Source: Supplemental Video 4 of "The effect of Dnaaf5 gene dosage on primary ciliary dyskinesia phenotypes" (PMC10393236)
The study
The authors made mice carrying a patient-derived missense (MIS) variant and a frameshift null allele of Dnaaf5, a cytoplasmic factor for assembling the dynein motors of motile cilia, and compared allele combinations across ciliated tissues, including airway, brain ependyma, sperm and fallopian tube.

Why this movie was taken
It is the wild-type (WT/WT) recording from the ependymal transport assay; a companion movie films MIS/MIS tissue. The lateral wall of a lateral ventricle was dissected as a whole mount and kept ex vivo. Fluorescent microbeads (Fluoresbrite, 2 µm diameter, diluted 1:500 in the methods) were placed on its dorsal side, toward the anterior region. The single greyscale panel shows bead fluorescence: bright spots are beads, and the cilia and tissue are not labelled. Beads lie at different depths, so some may look like dim, blurred discs or rings. There are 50 frames; no clock, scale bar or orientation label is visible, and the frame interval is not given in the text available.

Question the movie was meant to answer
Do beads on the surface of a wild-type ventricle wall move, and if so, where, in which directions and how uniformly?

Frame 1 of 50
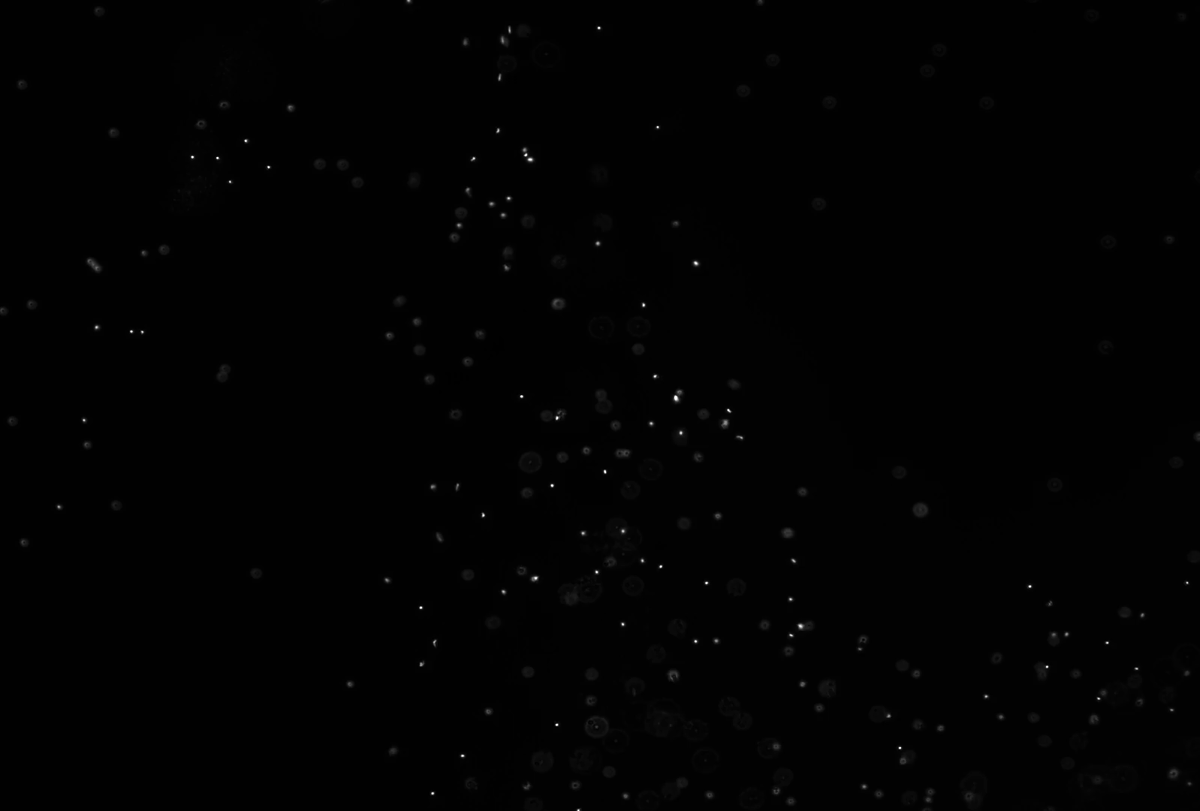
The wall of the lateral ventricle is lined by ependymal cells, each carrying a tuft of motile cilia. Axonemal dyneins slide the microtubule doublets against one another to bend each cilium. In mouse brain generally, basal bodies are aligned within and between cells, so the tufts beat in a shared direction and drive cerebrospinal fluid along the wall. Those dyneins must first be assembled in the cytoplasm with the help of factors such as DNAAF5. This wild-type tissue therefore shows what the surface can do with normal Dnaaf5 dosage, the reference for the MIS/MIS movie. The cilia are unseen, and the beads report the flow they make.

The preparation already holds beads at several depths: sharp points share the field with dim discs and rings, which lie out of focus and may sit in slower or differently directed fluid. Beads are unevenly spread, with a broad band through the middle, another group toward one lower corner, and sparse areas between. Flow could have gathered them, but so could the way they were deposited or the relief of the wall. A few in-focus beads look drawn out into short dashes, possibly from movement during exposure, though touching beads could look similar. One frame cannot establish transport or its direction.

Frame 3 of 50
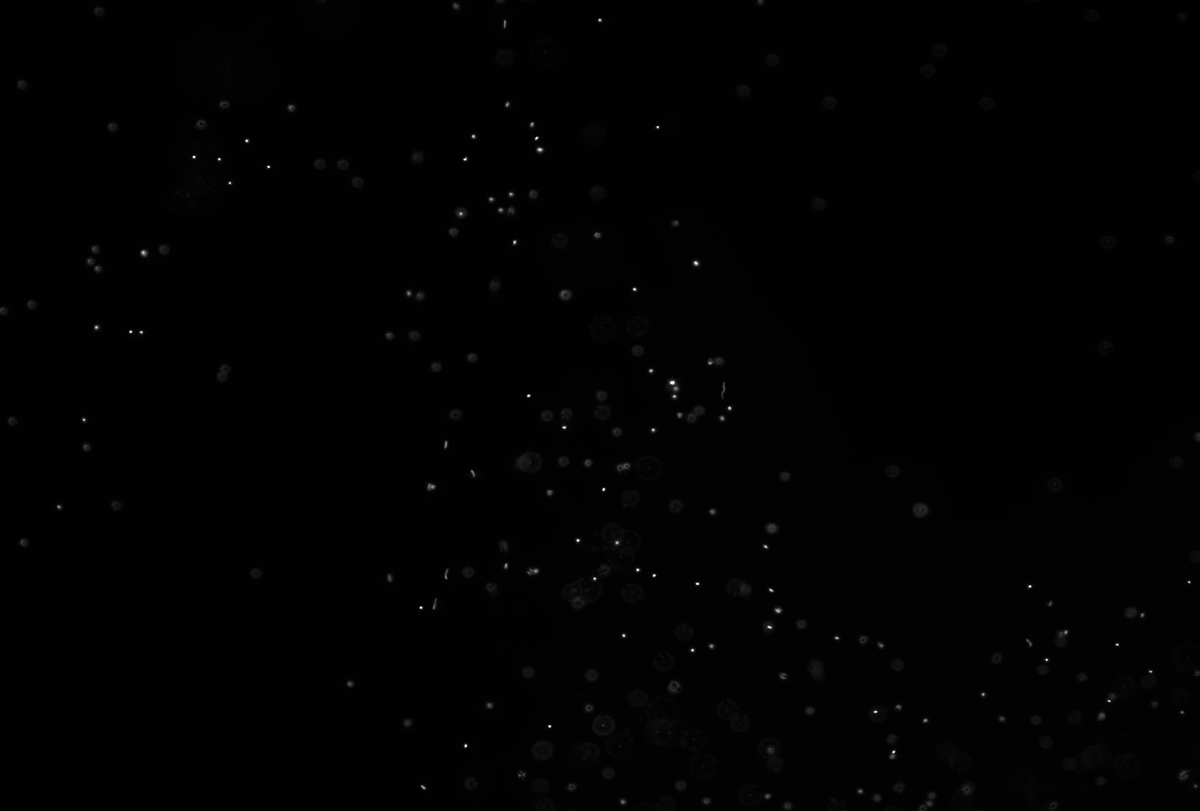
Cilia on the wild-type wall are probably driving a directed but patchy flow. Along one edge of the central band, several beads stream lengthwise toward its narrow end, travelling the farthest of those I could follow. They are drawn out along their path, so those dashes do reflect movement during exposure. Beads on the opposite flank move obliquely inward and the same way along the band, while a bright trio nearer the narrow end also advances together.

Between these streams, many beads barely shift, and some drift slowly the opposite way. That could be return flow, fluid at another depth, or locally different beating. In the corner group, some beads creep outward and others back toward the band.

Beads outside the band mostly stay fixed, ruling out stage drift; they may be stuck or over poorly ciliated areas. Brownian motion would not carry neighbours together, though residual flow from bead deposition remains possible.

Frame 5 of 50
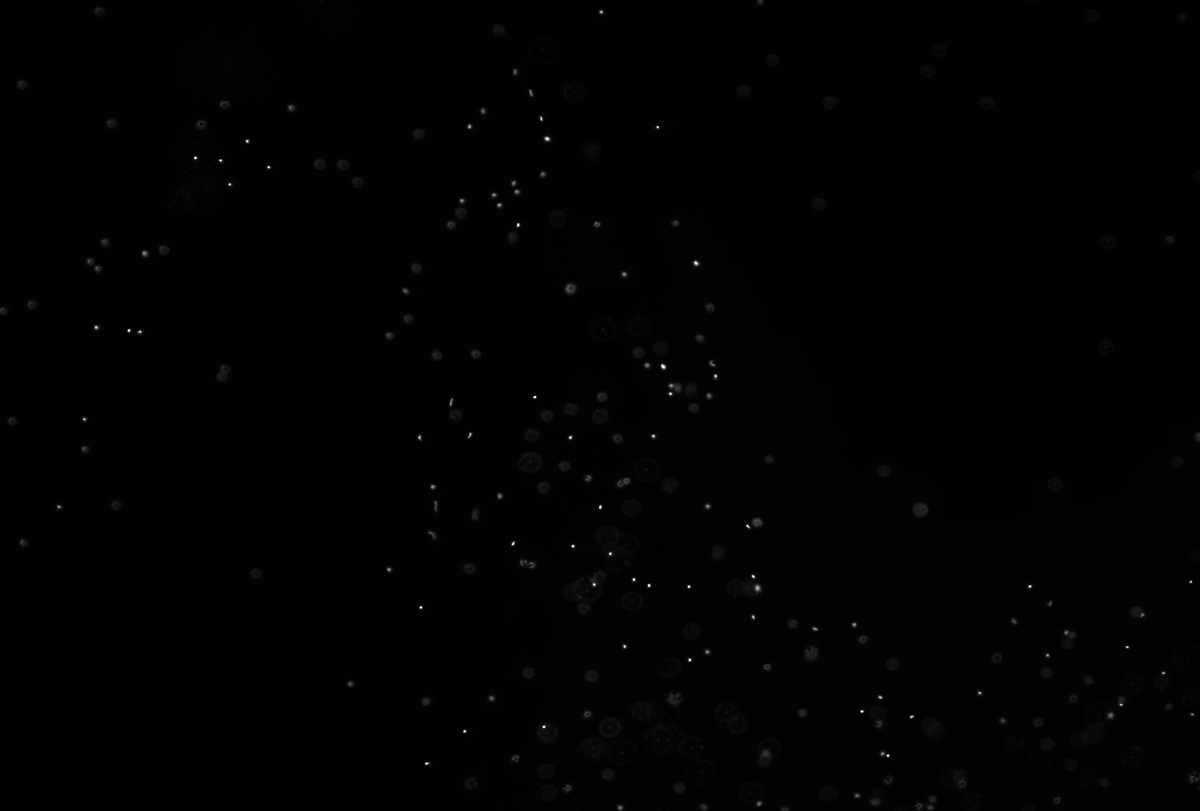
Cilia along both flanks of the band probably keep pumping fluid toward its narrow end, while fluid between them circulates back. On the faster flank, the same beads advance frame after frame; those entering nearest the broad end make the longest steps, and several farther along move more slowly, so propulsion or fluid depth probably varies along the edge. One bead pulls away from a neighbour that stays put, which suggests the stationary one is stuck.

The trio near the narrow end spreads out as its leader pulls ahead, as expected if fluid accelerates where the streams converge.

In the interior, neighbouring beads now drift backward together, so this is organised counterflow rather than Brownian wandering. Sharp beads share it, making a difference in depth alone less likely, but return flow and differently oriented beating remain possible. The corner group still splits, one side toward the band and the other away. Residual flow from bead deposition is not yet excluded.

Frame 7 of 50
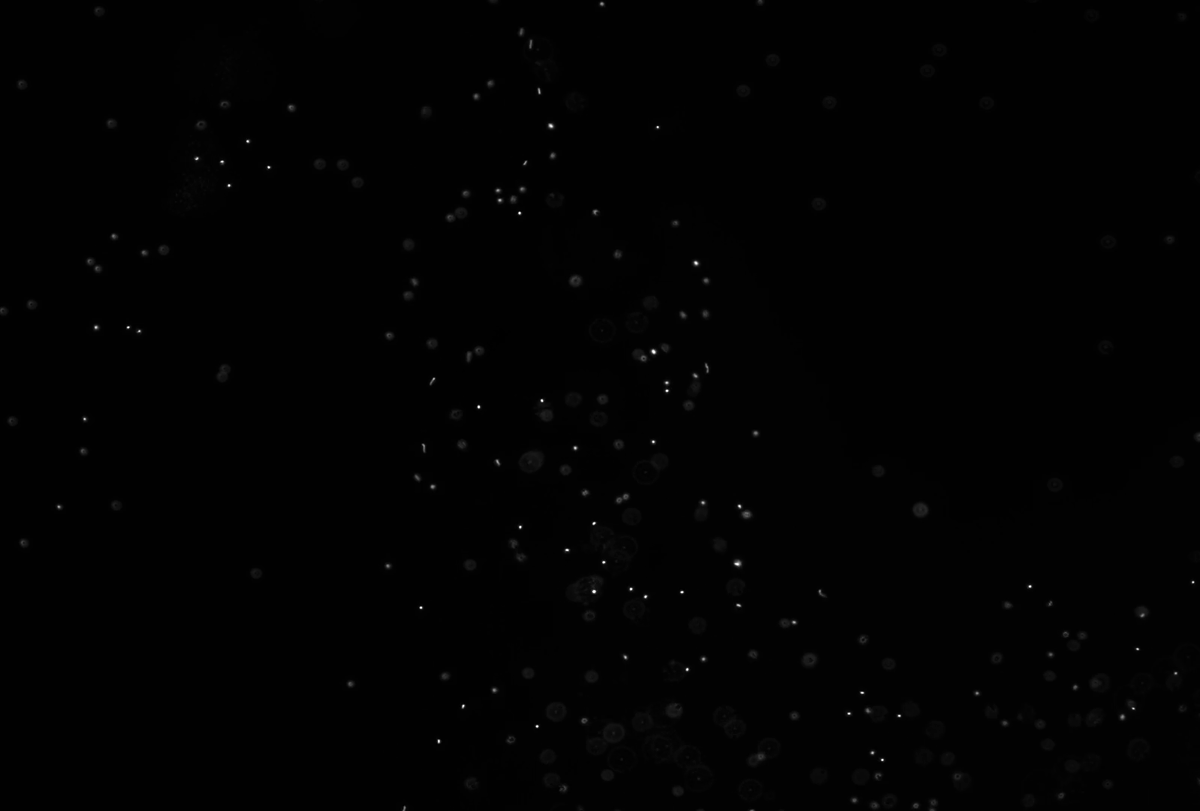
Cilia on the wild-type wall are still supporting persistent transport along both flanks of the band. On the faster flank, the outer beads move farthest, beads just inside move the same way with shorter steps, and interior neighbours drift slowly backward. This gradient across the stream fits marginal propulsion with recirculation inside it, though oppositely beating interior cilia could look similar. The speed differences I earlier placed along this edge seem to lie partly across it.

The streamlines also bend: beads swing outward around a stationary, probably stuck bead, while others downstream angle inward. Changing cilia orientation or wall relief could steer them.

The opposite flank draws fluid from the corner group: one elongated bead from that side advances into its stream, while beads on the group's far side keep moving away. The trio near the narrow end spreads further, its leader moving fastest. Fast-flank steps do not shrink over this interval, which slightly weakens residual deposition flow as an explanation.

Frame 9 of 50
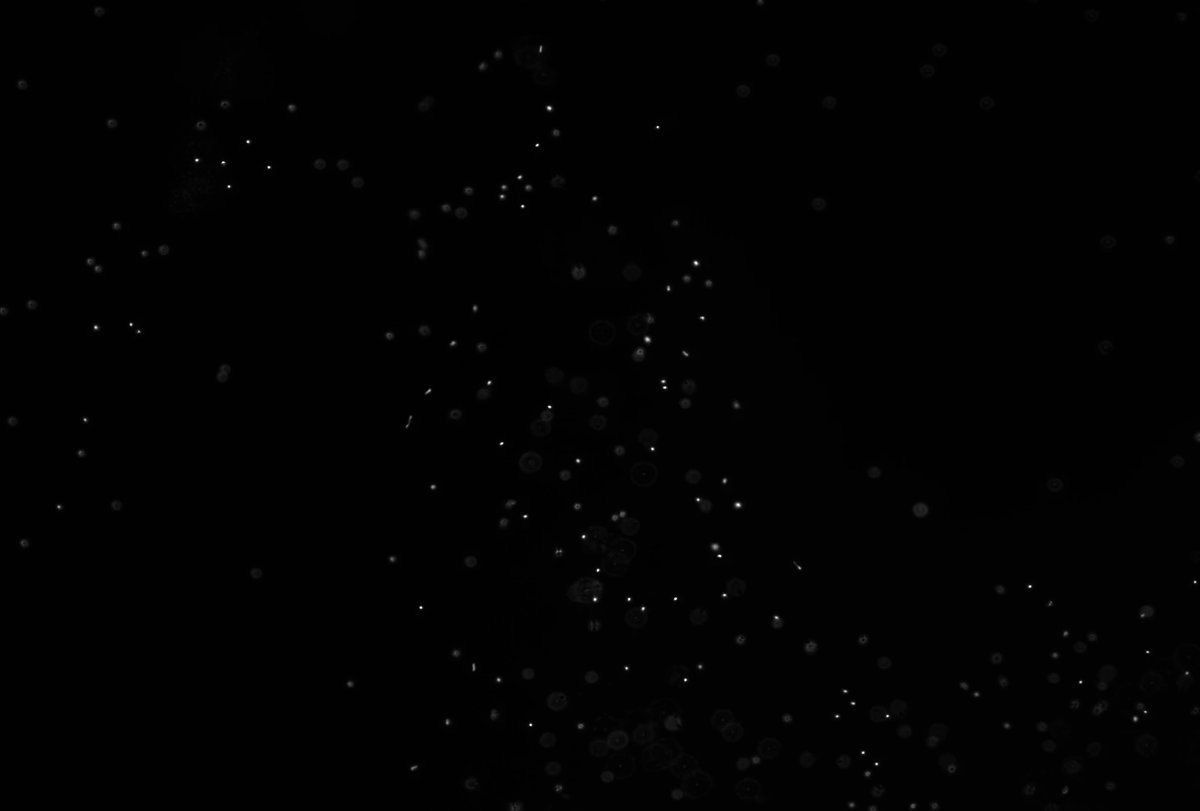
Ependymal cilia are probably driving a slow eddy beside the fast flank, rather than simply two opposed currents. Outer flank beads still advance in long steps without slowing, and their inner neighbours follow in shorter ones. Farther inside, sharp beads move backward, but those nearer the narrow end also drift away from the flank and some nearer the broad end angle toward it, while beads between them scarcely move. This turning favours recirculation driven from the margin, though interior tufts beating in other directions could still contribute.

On the opposite flank, close pairs of beads separate as they are carried inward and along the band. In one pair the sharper bead outruns its blurred partner, so speed probably changes over short distances, across the surface or with depth.

Near the narrow end, two leading beads leave the field and others follow, so transport continues beyond the imaged area. The corner group keeps dividing between the band and the far side.

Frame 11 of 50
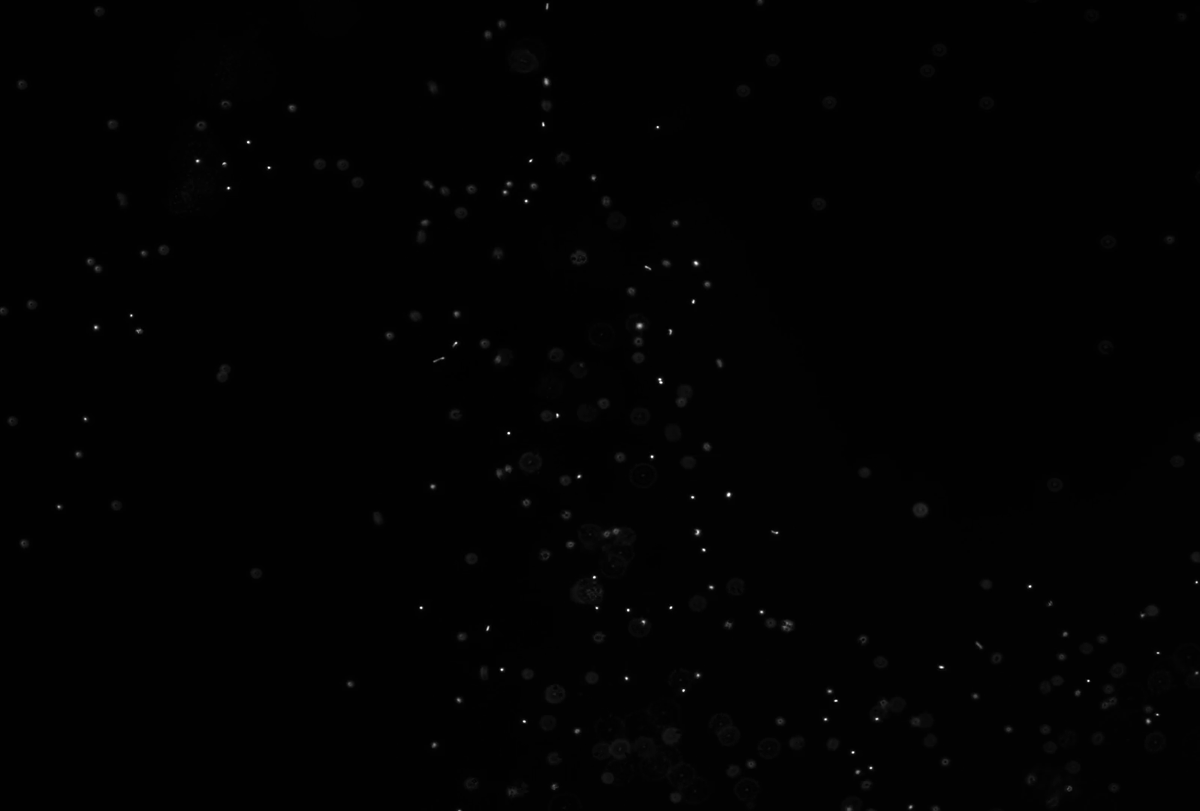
Ependymal cilia are probably still pushing beads directly along both flanks, not just leaving them to coast in residual flow. Outermost beads are drawn into dashes whose angle changes between frames, even lying across their net path. Successive ciliary strokes could shake a bead as it advances, though touching beads tumbling in shear would look similar.

The opposite flank shows the same gradient as the fast one: outer beads take longer oblique steps than those just inside, which supports propulsion concentrated at both margins.

The circulation also appears to have depth. Two sharp interior beads blur as they move, one angling backward toward the fast flank and the other creeping forward, while a blurred corner bead sharpens as it heads for the band. Fluid may therefore rise or sink between the streams, though a tilted or curved wall could also carry beads through focus.

Transport persists at the narrow end, where leading beads still outrun followers, and the corner group remains divided.

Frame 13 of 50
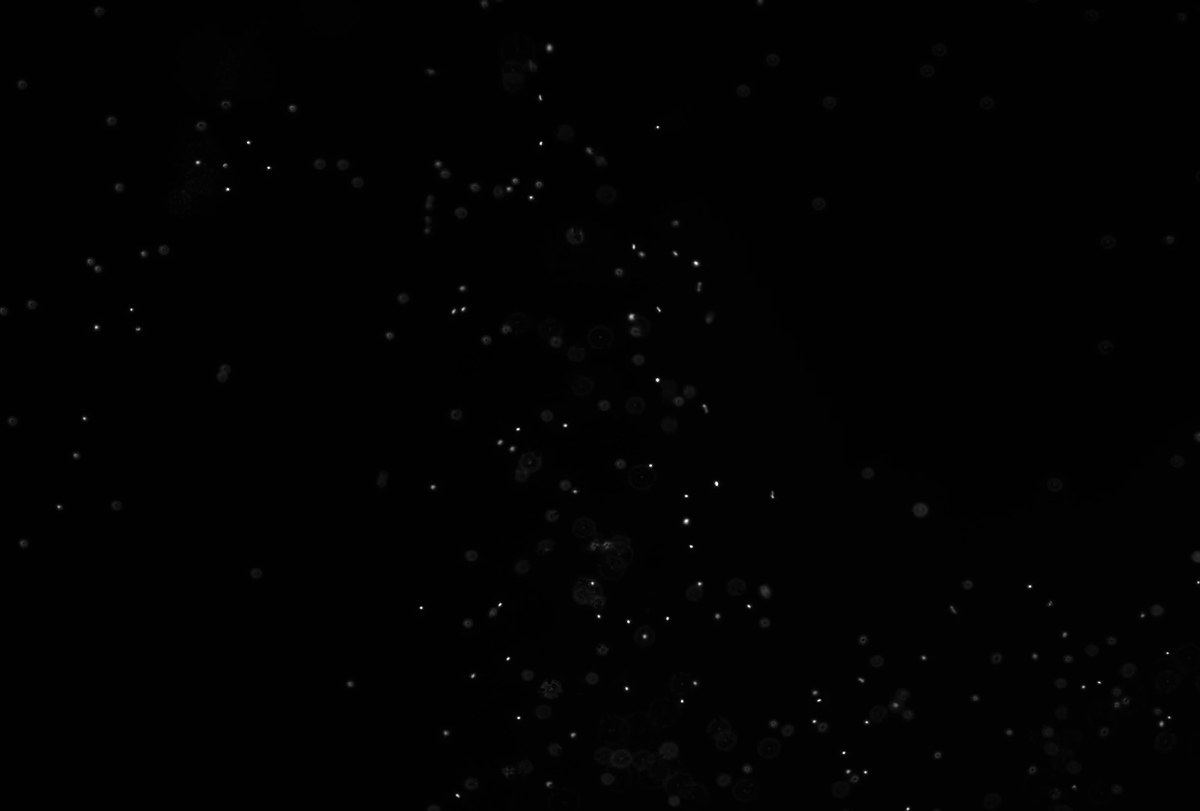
Ependymal cilia are probably still driving both flanks steadily, with the interior returning the fluid. On the fast flank, an outer blurred bead takes two similar long steps and draws almost level with a sharper bead moving less than half as fast. They now lie almost side by side, so depth probably contributes to speed alongside position across the stream. A large, strongly defocused bead near the narrow end even slips backward while sharp neighbours advance, suggesting a separate counterflow at another level.

Midway along the band, the turn of the eddy is clearer: one sharp bead just inside the fast flank creeps forward and inward, the next moves inward and backward, and those nearer the broad end drift straight back.

On the opposite flank, one outer bead goes from a crosswise arc to a compact spot to a lengthwise, two-lobed smear as it travels. The lobes could be two touching beads, but a rigid pair would not bend into an arc or taper, as this one does. Uneven displacement of a single bead during exposure is therefore likelier than tumbling. The corner group stays divided.

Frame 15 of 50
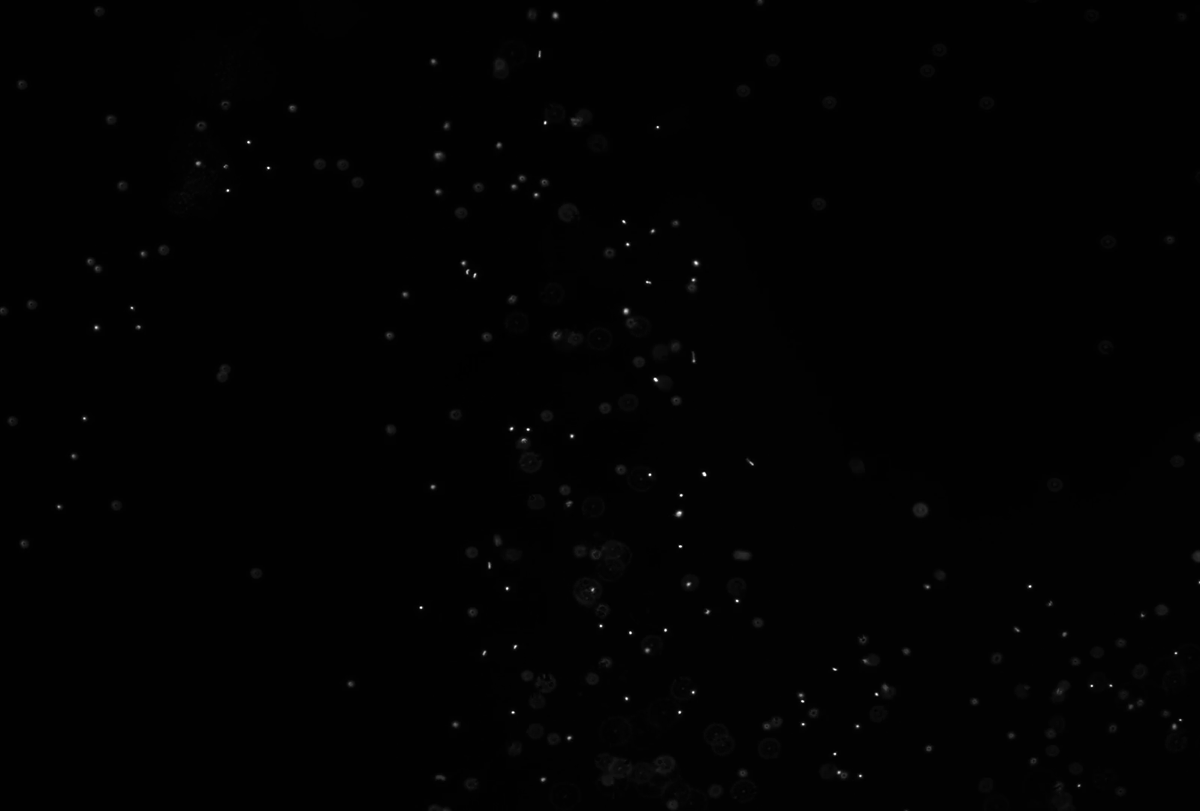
Ependymal cilia probably drive two slow eddies back to back, one inside each flank. The interior half of the opposite flank now shows the turn seen earlier only beside the fast flank: outer beads run forward and inward, the sharp beads just inside slide almost straight across, and the next ones in drift backward. The two return paths share the centre, which fits recirculation, though a central strip of tufts beating the other way could look the same.

The fast outer bead I was following has overtaken its slower neighbour, still taking steps about twice as long, while coming nearer focus. Distance across the stream therefore probably matters more to its speed than depth, tempering my earlier reading. On the same flank, two neighbouring beads smear into matching shapes that change together, even curving into parallel arcs. Independent doublets would hardly tumble in step, so displacement shared by neighbours, perhaps from ciliary strokes, gains support there.

The corner group remains divided.

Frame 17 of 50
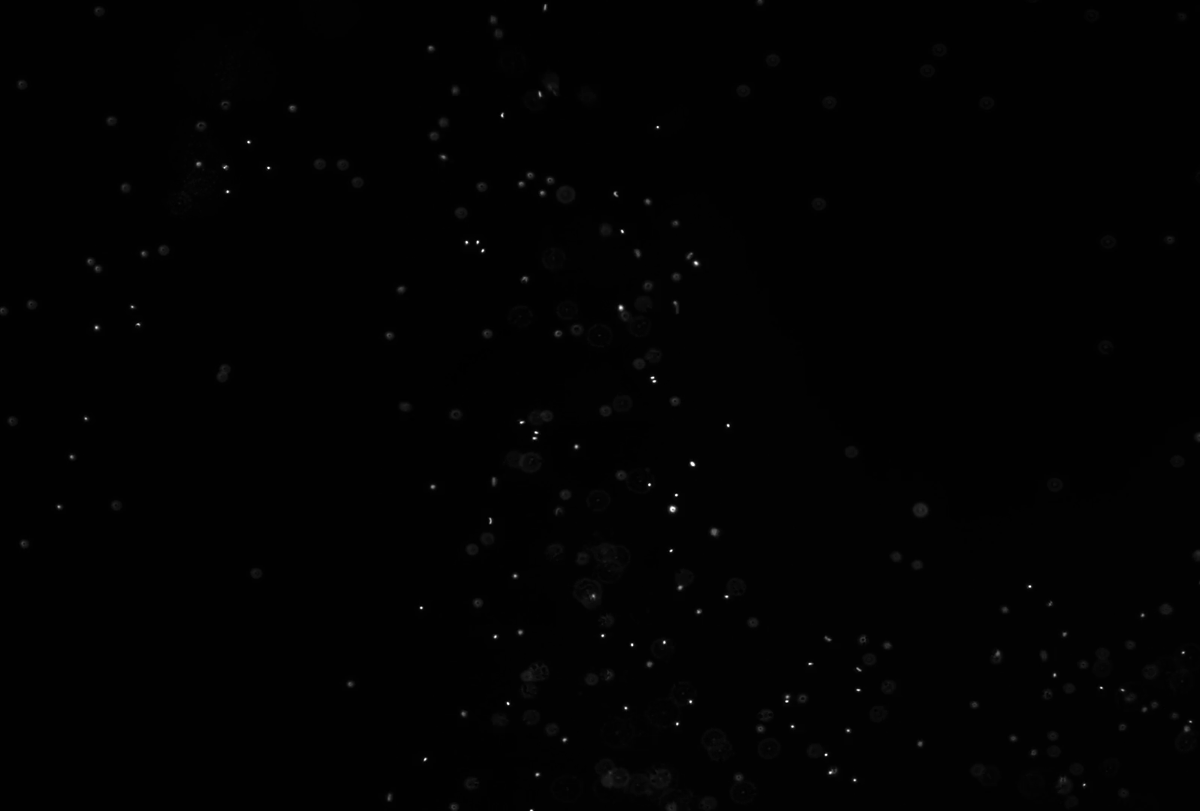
Ependymal cilia probably carry beads forward in pulses rather than at a steady speed. Three neighbours on the fast flank smear into parallel dashes roughly along their path, then all appear as points in the next frame, although their steps change only modestly. Their speed must therefore rise and fall within a frame interval, together for close neighbours, as local beating could cause. Stationary beads nearby stay round, so this is not vibration of the whole preparation. An outer bead on the opposite flank goes dash, point, dash as it advances by even steps, out of phase with the trio. Without the frame interval, neither a rhythm nor a beat frequency can be read. Touching pairs also exist: one just inside that flank resolves into two spots while hardly travelling.

Where the fast-flank eddy turns, a blurred bead sharpens as it slides inward and closes on a sharp one moving inward and slightly backward, so the turn probably includes some vertical motion.

Toward the narrow end on the opposite flank, a leading bead takes about twice its follower's step, suggesting the flow speeds up there too. Central beads keep drifting backward, and the corner group remains divided.

